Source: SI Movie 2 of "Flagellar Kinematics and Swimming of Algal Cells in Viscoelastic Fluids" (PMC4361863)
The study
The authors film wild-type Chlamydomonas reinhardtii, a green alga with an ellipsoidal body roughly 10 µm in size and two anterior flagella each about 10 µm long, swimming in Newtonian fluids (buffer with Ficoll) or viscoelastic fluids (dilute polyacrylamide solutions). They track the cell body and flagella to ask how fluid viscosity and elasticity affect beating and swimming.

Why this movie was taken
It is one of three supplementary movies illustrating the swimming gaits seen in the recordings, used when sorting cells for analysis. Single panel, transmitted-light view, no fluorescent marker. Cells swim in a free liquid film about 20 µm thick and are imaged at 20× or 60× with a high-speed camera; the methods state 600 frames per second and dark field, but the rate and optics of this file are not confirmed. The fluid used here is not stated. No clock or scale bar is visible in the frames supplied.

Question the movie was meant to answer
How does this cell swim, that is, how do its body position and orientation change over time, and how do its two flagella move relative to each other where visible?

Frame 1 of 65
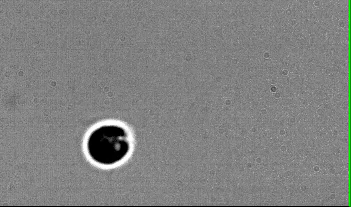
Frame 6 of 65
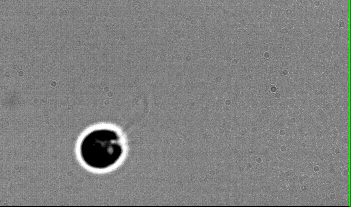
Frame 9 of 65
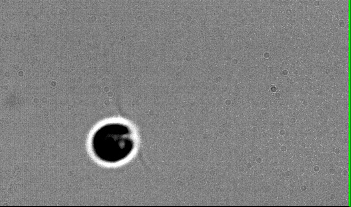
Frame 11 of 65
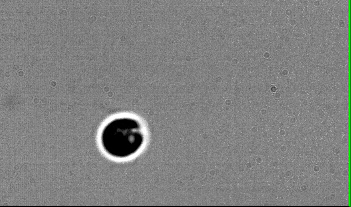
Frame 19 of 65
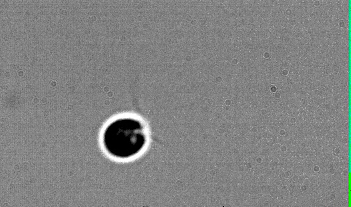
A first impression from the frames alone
The slips may belong to a repeating 33-frame pattern of four beats against three, rather than being isolated events. Seen: the two mismatches match step for step about 33 frames apart. Frames 19, 21, 22, 24, 26, 28, 30 and 32 closely resemble frames 52, 54, 55, 57, 59, 61, 63 and 65 in flagellar posture and body tilt, although the cell has moved on. The ordinary beats match at the same lag (4 and 37, 9 and 42, 15 and 48, 17 and 50). The better-seen flagellum is extended near frames 6, 17, 24, 30, 39, 50, 57 and 63. The partner starts or makes its power stroke near 8, 19, 30, 41, 52 and 63. From 17 to 50 the better-seen flagellum therefore makes four beats and the partner three. Established: two coupled oscillators with a large enough frequency mismatch can slip regularly, whereas slips of a locked pair driven by noise should be irregularly spaced. Inference: this cell may be in a nearly periodic drifting state whose mean beat rates differ by about a third, so 'breaststroke with occasional slips' may understate it. Only two cycles are present, so coincidence remains possible.

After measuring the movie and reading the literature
One flagellum beats four times to three
In this short clip of one swimming alga, one flagellum makes four beats for every three of its partner and the pattern repeats once after 33 frames, but a single repeat cannot show whether the extra beats are regular or come by chance.

The claim of regular timing cannot be tested here: one cell, two slips, one interval between them. What follows is what the clip does show.

The cell swims up and right by breaststroke and twice loses step. I tracked the body through all 65 frames, plotted flagellar darkness by angle and time, and compared the movie with itself at each lag. The reader's pattern is present. Motion along the path correlates 0.98 with itself 33 frames later, against 0.69 at one beat, 11 frames. Velocity mismatch falls about threefold at lag 33, in the synchronous part (0.85 against 2.07 px/frame at lag 11) and in the slip part (0.66 against 3.12). Body tilt agrees. No frames are duplicated. The upper flagellum strokes at 8.2, 18.4, 22.9, 31.3 and 40.9, 51.1, 56.0, 64.5; the lower at 7.1, 19.0, 30.3 and 40.7, 52.6, with a last one near 64 seen by eye. That is four to three, twice. In 2 of 2 slips the extra stroke is early and short-reaching. The two other movies show no slip, as expected.

The repeat is not exact: stroke timing differs by up to about 0.9 frame and single-frame flagellar images match weakly.

Mean rates differing by a third in this clip are seen. The cause is untested. Beats and slips from the movie in random order gave a repeat of 0.95 or more in 34 to 52% of clips, so a strong repeat mainly says that slips look alike. A noisy oscillator model fits the mean interval both above and below the locking threshold. Drift is favoured by the single locked beat between slips and the upper flagellum's early lead; I give it about 40%. The slips did not turn the cell: course and body angle were nearly unchanged across the first, unlike the caption's suggestion.

The supplement names this gait 'wobble', states that the flagella differ in frequency and plots peaks near 54 and 71 Hz, where 3 and 4 beats in 33 frames at 600 fps would fall (54.5, 72.7). My along-path spectrum shows only 55 Hz; higher peaks appear in sideways motion. Figures 1 to 5 show regular cells only. Wan and colleagues describe the same slips, alike within a cell and frequent in some cells, and Leptos and colleagues explain drifts. The observation is accurate, the behaviour known, and only evenly spaced slips would be new. A longer recording would decide.

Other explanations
1. Chance-timed slips of fixed form: not excluded, about 55% as the cause. Beats and slip pieces cut from this movie and put in random order gave an autocorrelation of 0.95 or more somewhere in lags 20 to 45 in 41 to 52% of clips with one set of pieces and 34 to 45% with another, for slip chances 0.2 to 0.7; at lag 32 to 34 it was 9 to 15% and 0.1 to 8%. The second figure depends strongly on where the pieces are cut (22 or 20 frames), so only the first is used.
2. Drift: not excluded, about 40%. A noisy phase model with a 33-frame mean gives interval CV 0.07 to 0.56 above threshold and 0.67 to 1.13 below; one interval cannot place the cell.
3. Loop, splice or duplicate frames: rejected, under 1%.
4. Miscounted beats: about 3%; body velocity and tilt give the 33-frame repeat without the flagella.
5. Turning event, as the SI caption suggests: not supported in this clip. Course was 21.7 deg before the first slip, 28.5 deg across it, 27.4 deg after, and body orientation from frame 17 to 39 changed by about 1 deg.

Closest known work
Nearest: PMC3973360 (Wan, Leptos, Goldstein 2014; opened). Same: trans flagellum goes about 30% faster with smaller reach, cis unaffected, whole beats, successive slips in one cell overlap, some cells slip often; drifts mentioned. Differs: held cells, long records; no regular slip spacing in the passages read. Left as new: only the possibility of evenly spaced slips in a free swimmer, on one interval.
PMC7616080 (Leptos 2013; opened): wild-type slip 82 Hz against 59 Hz; drift as a washboard tilted by a large frequency difference. Differs: mainly ptx1 antiphase.
PMC7616081 (Wan and Goldstein 2014; opened): switching between synchrony and drifts on about 10 s. Differs: held cells, beat intervals.
PMC11098555 (eLife 2024; opened): intrinsic rates 45 and 65 Hz in a model, slips sparse. Differs: flow entrainment.
PMC4528573 (Volvox; opened): recurrent, mostly non-random phase defects compared to slip events. Differs: colony.
The 2009 slip and drift papers and Rüffer and Nultsch were not opened.

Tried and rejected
Looped frames. Turning event: course and body angle hardly change across the first slip. Body moments as an exact tilt: noisy, used only for correlation. Line detector: missed or doubled lower strokes in SI Movie 1, missed the sixth lower stroke in the main movie, and also marked upper recovery loops (21.1, 28.5, 36.7, 46.2, 54.1, 60.9) that I set aside by hand using checks. Random-order clips: share landing at lag 33 changed from 13% to under 1% with the choice of pieces, so not used as evidence. Along-path spectrum: no second peak.

